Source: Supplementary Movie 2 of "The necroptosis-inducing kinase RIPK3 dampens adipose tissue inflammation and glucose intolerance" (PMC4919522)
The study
The authors examine what RIPK3, a kinase involved in a regulated form of cell death (necroptosis), does in fat tissue of obese mice, and use cultured cells to study how different cell death pathways are engaged.

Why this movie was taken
It is one of two cell-culture movies; the other shows TNF without zVAD. L929 mouse fibroblasts were incubated with zVAD (20 µM, an inhibitor of apoptosis) for 1 h before TNF (20 ng/ml) was added. Single panel, greyscale transmitted-light time-lapse; no fluorescent marker is mentioned. Cells were kept at 37 °C and 5% CO2. The methods give one image every 3 min; the printed clock runs from 0 to about 8 h over 138 frames (about 3.5 min per frame). It is unclear whether clock zero is the TNF addition or includes earlier imaging. Scale bar 50 µm.

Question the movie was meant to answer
Do L929 cells die after TNF when zVAD is present, and if so, when and with what morphology?

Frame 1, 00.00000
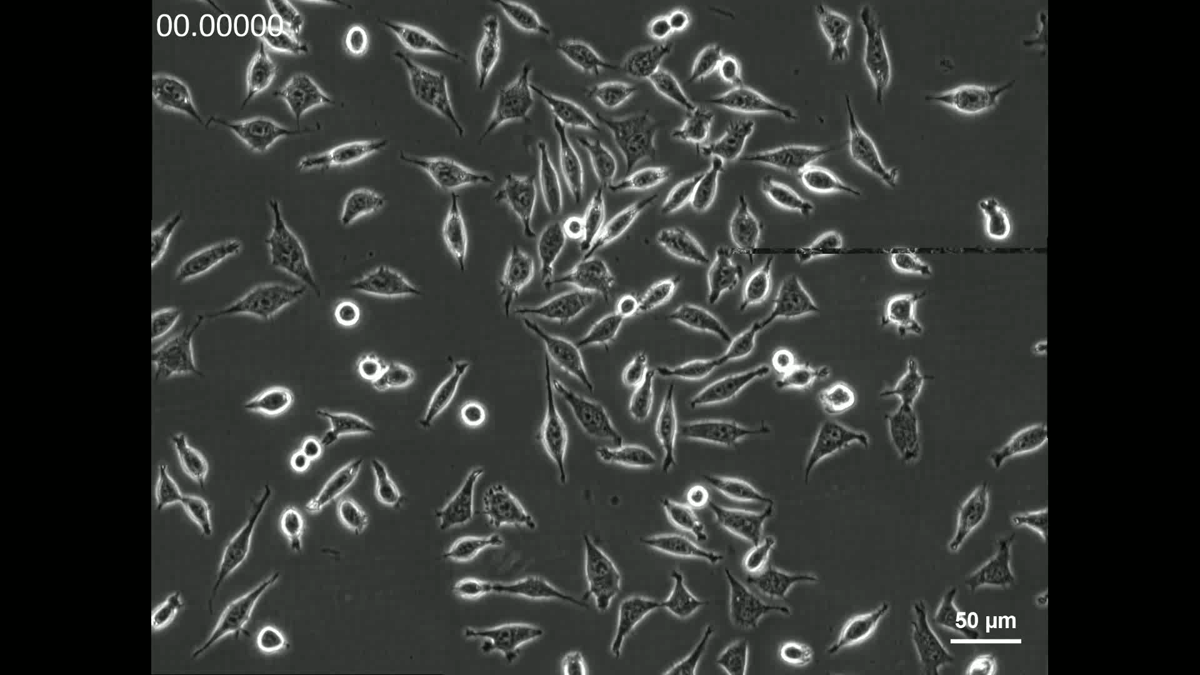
These are L929 mouse fibroblasts, adherent cells that crawl and divide on the dish, with TNF receptor 1 on their surface. In other work, receptor engagement supports NF-κB survival signalling but can also assemble a death complex containing RIPK1, FADD and caspase-8. Active caspase-8 can drive apoptosis and also restrains necroptosis by cleaving RIPK1 and RIPK3. With zVAD blocking caspases, RIPK3 can instead phosphorylate MLKL, which permeabilises the plasma membrane. L929 cells are known to be unusually prone to this, even with TNF alone. The movie asks whether and when they die, and whether they swell and rupture, as in necroptosis, or shrink and fragment, as in apoptosis. Without a molecular marker, shape can suggest the pathway but not prove it.

At clock zero the population looks largely healthy. Most cells are attached as spindles or polygons with tapering processes, and many show a distinct nucleus with dark nucleoli. Their crisp, refractile edges suggest intact membranes. The scattered round, bright cells, some in pairs, are probably mitotic or newly divided, although loosely attached or dying cells can look similar; a few have irregular, rough outlines. No widespread death is evident, but whether TNF is already present is unclear.

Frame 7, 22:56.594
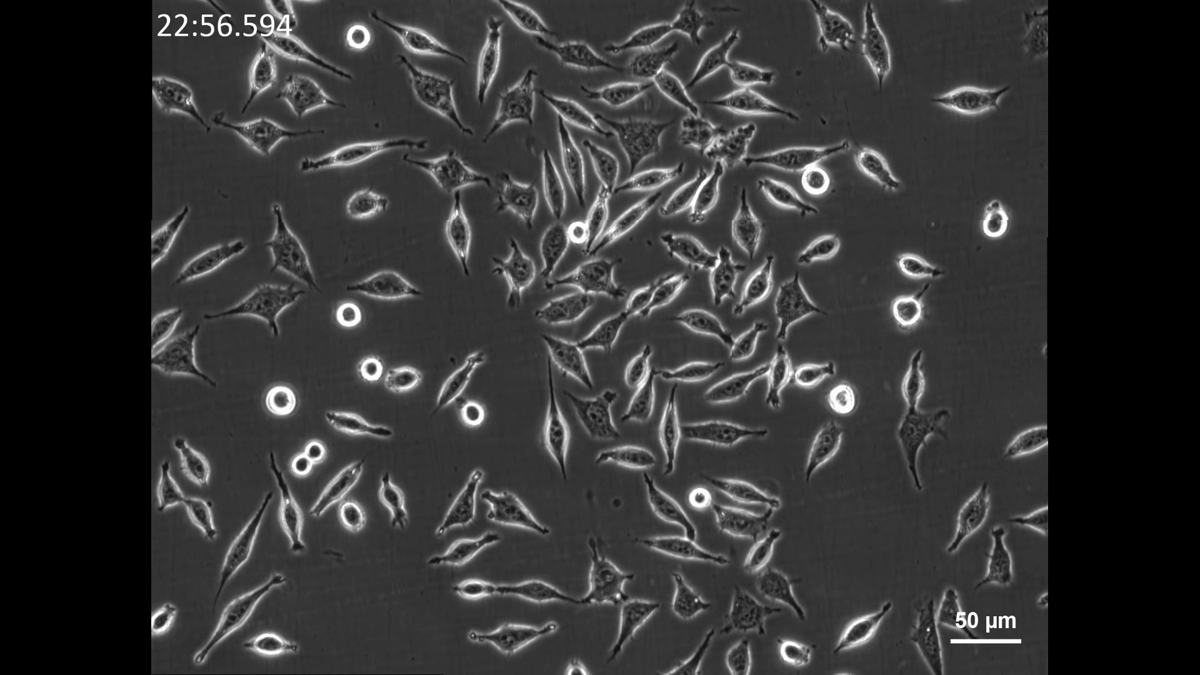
The fibroblasts are still alive and motile 23 minutes in: they extend, retract and shift against one another, and none swells, loses its refractile edge or breaks up. The block on caspases has not yet been followed by visible membrane failure, either because TNF signalling is still upstream of MLKL pore formation or because TNF is very recent.

Rounding runs in both directions. The touching round pair at the upper edge has flattened into two spread cells that still touch, probably daughters rebuilding adhesions after division, and several single round cells have drawn out into spindles. Meanwhile, a few attached cells have pulled in and become large, smooth spheres, as in mitotic entry, though early detachment could look similar. Several smaller spheres, including one pair, have not changed, so they may be poorly attached or already dead rather than newly divided, as I suggested earlier.

Two neighbours in the dense cluster stay rough and knobbly, as they were at clock zero; one of them contracts into a rough ball by about 10 minutes and spreads again by 23. A surface already uneven at the start, and a contraction that reverses, suggest ruffling or contractile blebbing rather than a new response or early death.

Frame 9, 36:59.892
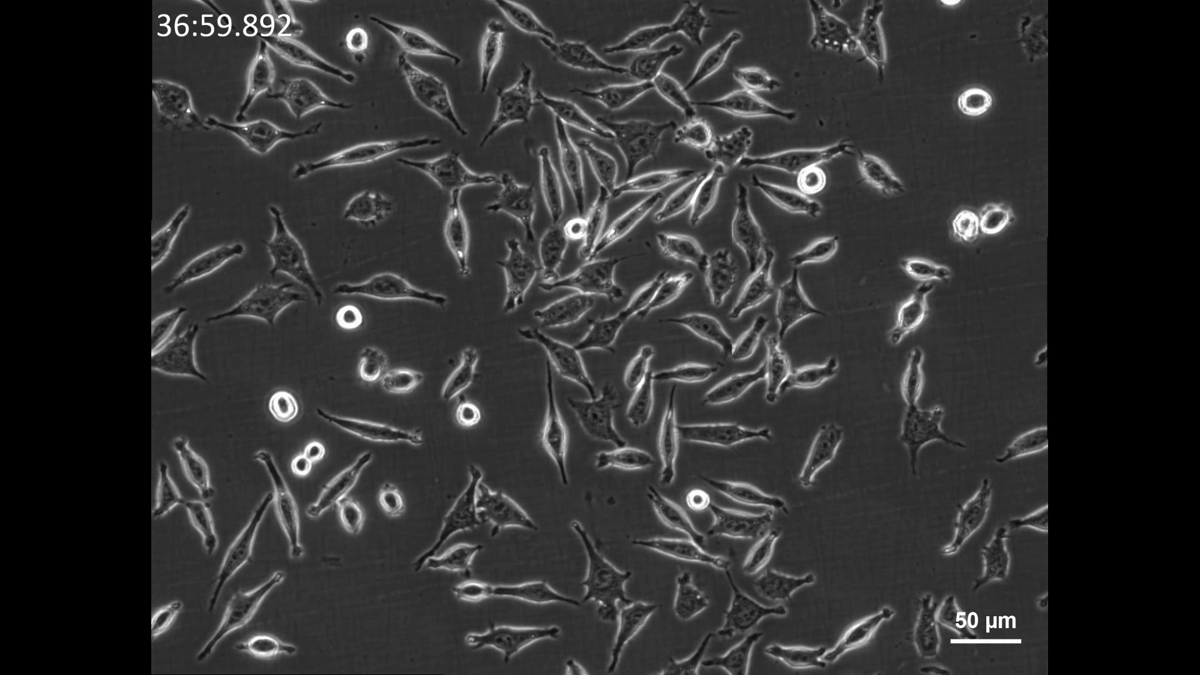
The fibroblasts are still intact at 37 minutes and keep remodelling their adhesions, so necroptotic membrane failure is not visible yet. Most stay attached with crisp edges, and none swells into a pale, flattened ghost.

Rounding still runs both ways. An isolated spindle near the upper right has pulled in to a bright oval, while a round cell below it, still tethered by processes, has re-spread into a spindle; that recovery requires working actin and adhesions, so rounding alone is not death. One large smooth sphere at the left has become oval, possibly anaphase elongation, though no division is visible.

Another round cell has left its place beside the dense cluster, and a rough-surfaced one has appeared next to a round neighbour farther right. It may be the same cell, detached and drifting, or a new division.

Of the two knobbly neighbours, one has contracted and rounded while the other stays knobbly. This could be early stress or ordinary contractile blebbing. The small touching pair remains unchanged, supporting poor attachment or prior death.

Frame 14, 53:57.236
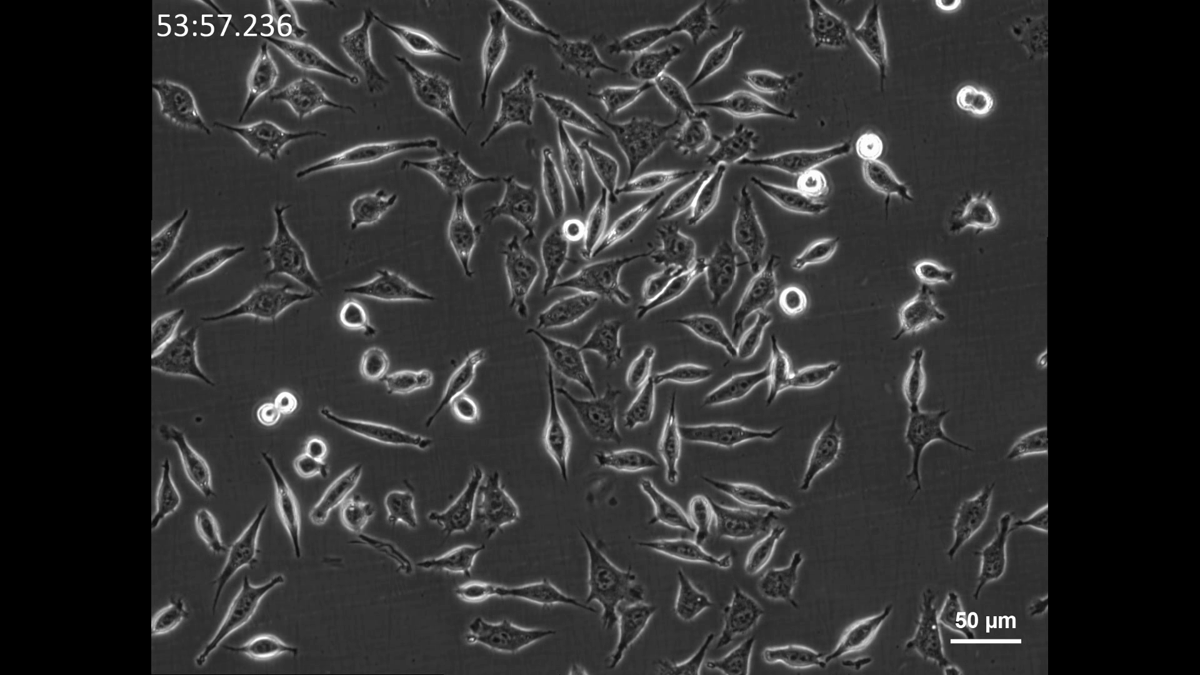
The fibroblasts are still completing the cell cycle at 54 minutes, so TNF signalling, if it has begun, has not visibly compromised them. The large oval cell at the left pinched into two bright daughters by about 47 minutes, confirming the suspected anaphase. The isolated cell near the upper right that had rounded up now has a cleavage furrow, so its rounding was mitotic. Cytokinesis requires a working actomyosin ring and an intact membrane.

Several other round cells have flattened or sent out processes, rebuilding adhesions. One member of the small touching pair is now spreading, so I was wrong to favour poor attachment or prior death; they are probably daughters. The contracted knobbly neighbour has also flattened again, favouring reversible contraction over early death.

The rough round cell at the right left its partner, which spread with spiky protrusions; a similar sphere appeared abruptly beside a spindle, probably the same cell drifting. No cell shows necroptotic swelling and rupture or apoptotic fragmentation.

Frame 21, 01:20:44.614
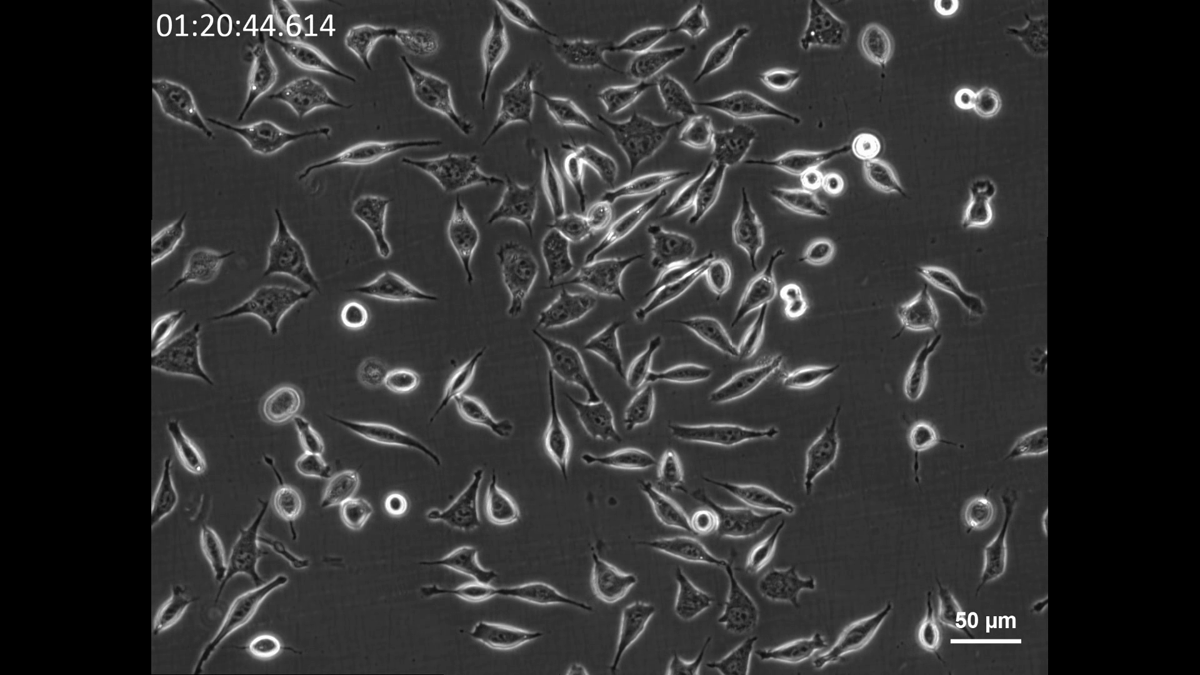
Membrane failure probably begins in this interval, in a few cells rather than as a synchronous wave. In the lower dense group, one spindle rounds and becomes bright at about 61 minutes, loses its refractile edge by 71 minutes, and is a pale, granular remnant by 81. Loss of phase contrast while the body stays in place, without scattered fragments, fits leakage of cytosol through a ruptured membrane, as expected if MLKL has been activated, though shape alone cannot prove it. A round cell at the left and an upper-left cell have also turned pale and granular, probably the same process.

More spindles now retract into ovals or spheres trailing thin processes. This could be prelytic swelling or detachment, but some may be entering mitosis: one sphere in the dense region split into two by about 61 minutes, and another is furrowing now. The two daughters at the left have been replaced by one large oval, perhaps through furrow regression or overlap. Committed and cycling cells therefore coexist.

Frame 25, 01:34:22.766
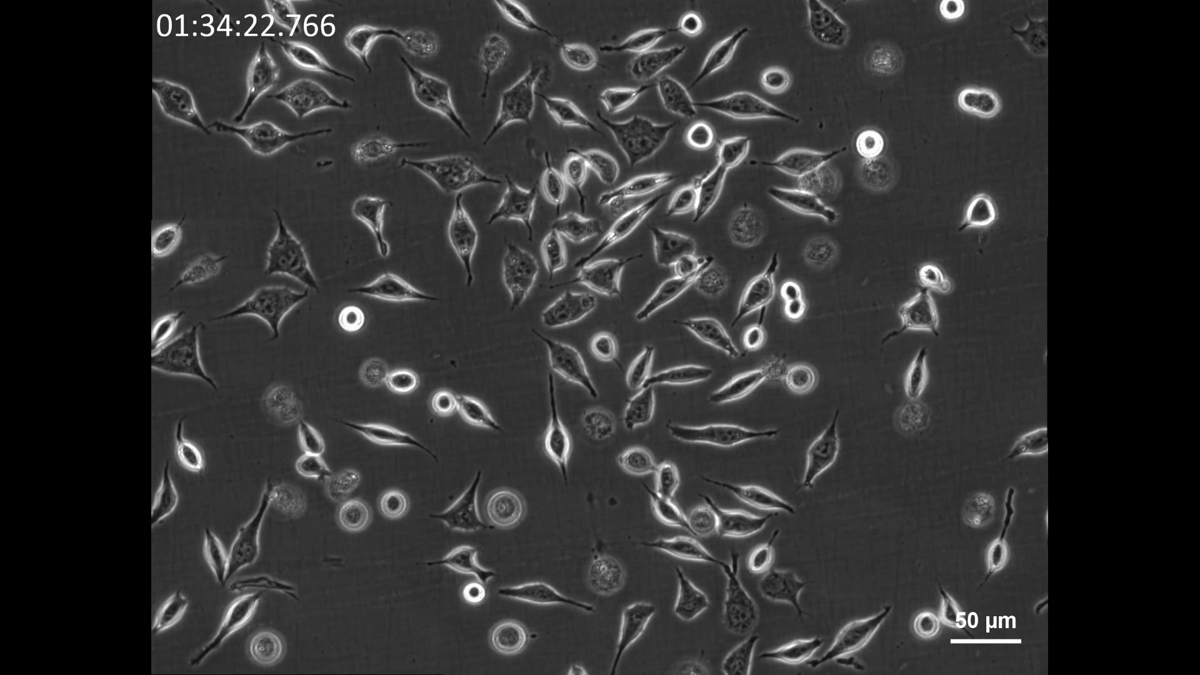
Lytic death has now accelerated into a scattered burst, with about sixteen more fibroblasts becoming pale, granular ghosts in about 14 minutes. In the dense area, one spindle is still elongated at 84 minutes, swells into an oval by 88, is a ringed sphere at 91 and a ghost by 94. This fits osmotic swelling as MLKL pores disturb ion balance, followed by rupture and loss of the cytosolic protein that gave the cell phase contrast. No dye or marker confirms it.

Recent division gives no obvious protection, and swelling can undo it. The left-hand oval that replaced two daughters becomes one ringed sphere at 84 minutes and a single ghost by 87. The pair that divided in the dense region at about 61 minutes swells, becomes two overlapping rings at 87 and one ring at 91, then a ghost by 94. Fusion through a bridge not yet cut is more likely than overlap, because each pair leaves one body. Farther right, a doublet at the upper right is losing its furrow, while the furrowed one beside the dense group stays bright.

The ovals and tethered spheres I left open were often prelytic: the oval near the upper right and the tethered cell at the right both became ghosts. Ghosts lie beside intact spindles, suggesting each cell crosses its own threshold rather than dying in a spreading wave. They persist as single bodies without apoptotic fragmentation, as expected with caspases blocked.

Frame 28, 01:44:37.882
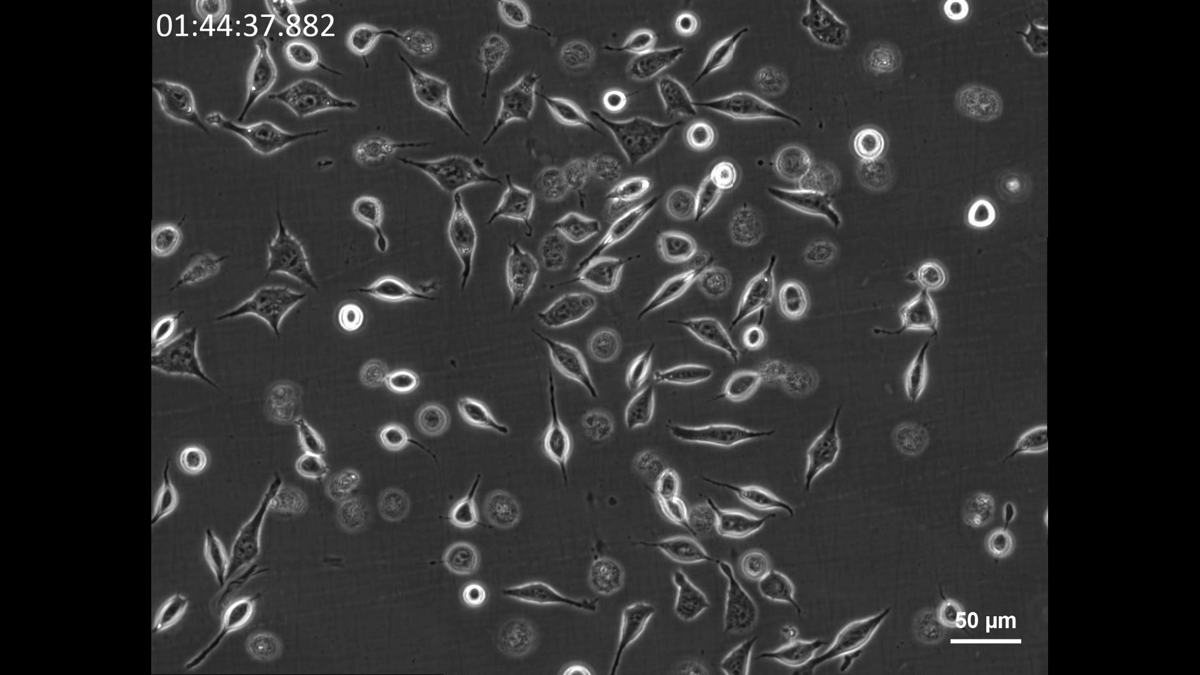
The fibroblasts keep lysing at a high rate: roughly fifteen more become ghosts in 10 minutes, while many spindles still hold their shape. In the dense group, three adjacent cells swell into ringed ovals by about 98 minutes, and all are pale and granular by 105. Each cell's final step is therefore fast, a few minutes from swelling to lost contrast, although cells enter it at different times. Such neighbours failing together may be sisters sharing similar levels of RIPK3 or MLKL, or responding to a local signal; chance is also possible.

Dividing cells also fail. The furrowed doublet at the upper right rounds into one ringed body by 101 minutes and is a ghost by 105; a second doublet, right of the dense group, loses its furrow and becomes a single oval, still refractile. Swelling or loss of cortical actomyosin tension probably undoes cytokinesis, making furrow regression more plausible for the earlier left-hand daughters.

Several bright spheres persist, so rounding alone does not set the moment of rupture.

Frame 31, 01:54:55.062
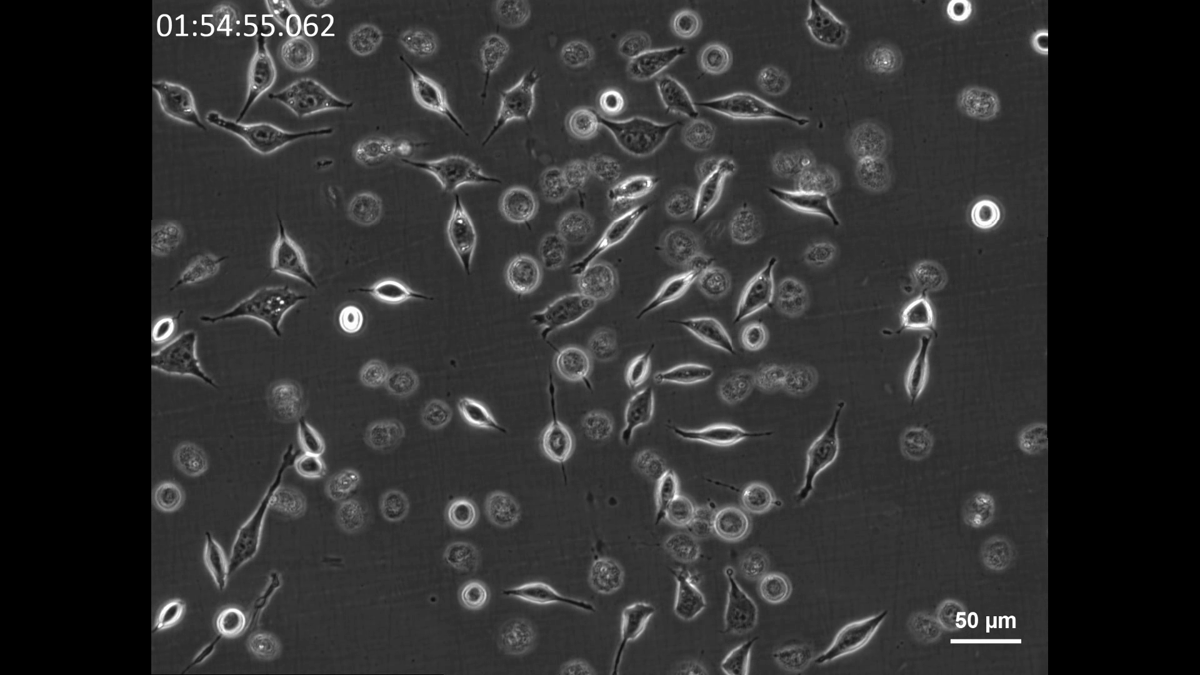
The fibroblasts are lysing faster than before: about two dozen more become ghosts in 10 minutes, against about fourteen in the previous ten, so ghosts and ringed, swollen cells now rival the spindles in number. In the dense group, an angular cell is a ringed sphere by 108 minutes, enlarges by 111 and is pale and granular by 115. Swelling before contrast loss favours osmotic lysis through MLKL pores, although rounding and focus also affect apparent size. The doublet that had lost its furrow lyses by 108.

Several long-lasting bright spheres now fail too, including two near the upper right and one lying over a spindle. That spindle stays intact, so even close contact with a rupturing cell does not immediately kill it.

More spindles and polygons become ringed spheres, some leaving long processes behind, probably because the cell body swells faster than its adhesions release. Others become narrower and brighter without rupturing, perhaps an earlier stage of retraction. No cell shows clear apoptotic fragmentation.

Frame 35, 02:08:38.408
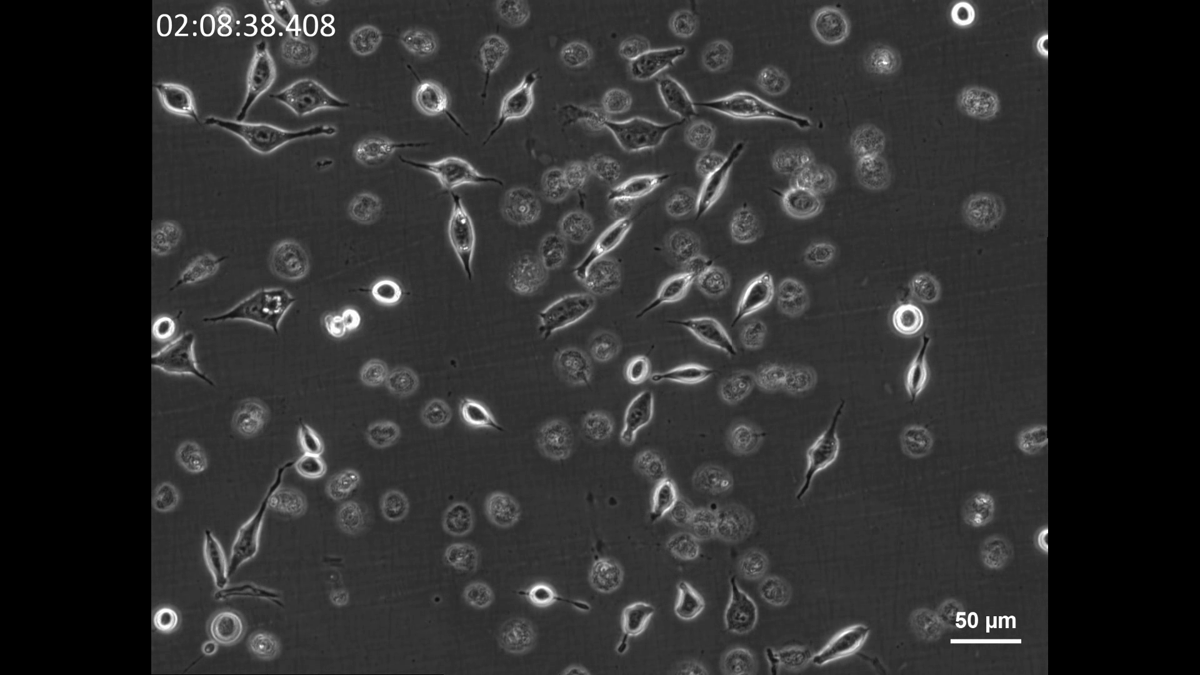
The fibroblasts continue lysing one by one. Roughly twenty more become ghosts in 14 minutes, slower than the previous two dozen in ten, partly because fewer intact cells remain. One spindle right of the dense group shows the whole sequence: it is slim and bright at 115 minutes, an oval with thin tethers by 122, a ringed sphere at 125 and a ghost by 129. This supports narrowing and brightening as an early stage, probably cortical retraction before MLKL-type pores let the cell swell and burst. The bright sphere at the far right shows the last step, enlarging into a paler double ring by 122 minutes and losing contrast by 125.

One long-lived bright sphere at the left elongates, then becomes lobed by 129 minutes. This is probably a mitotic cell attempting cytokinesis, although blebbing could look similar. Several spindles at the upper left barely change, so sensitivity or timing still differs widely between cells.

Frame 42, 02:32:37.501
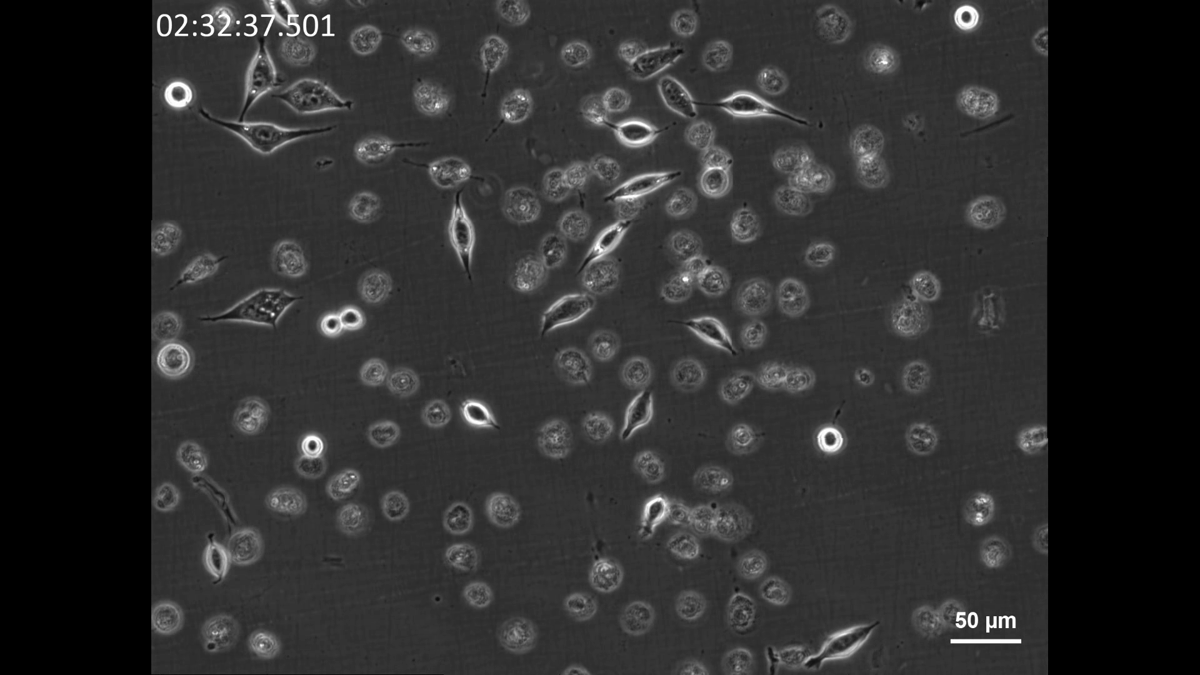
The fibroblasts are still lysing, but more slowly: about twenty more fail in 24 minutes, roughly a third of the peak rate, and ghosts now clearly outnumber the 25 or so intact cells. The most sensitive cells have probably gone, leaving fewer and slower ones. In the centre, one cell is already rounded at 129 minutes, while its spindle neighbour retracts into a sphere only by about 142; both are ghosts by 153. Time spent rounded therefore varies, so rupture probably awaits a separate threshold such as MLKL pore load. Two touching cells at the left, the probable daughters seen as a small pair since clock zero, both round by about 139 minutes. The lower is lysed by 149 while the upper stays bright, so even likely sisters in contact need not fail at the same moment. They also stay two bodies, unlike the younger pairs that merged, perhaps because their bridge has been cut.

The lobed left-hand cell has resolved into two even, bright spheres, supporting mitosis over blebbing and showing that cytokinesis can still proceed here. Among the survivors, one central spindle has lengthened, so its cytoskeleton and adhesions still work. Ghosts remain single bodies, without apoptotic fragmentation.

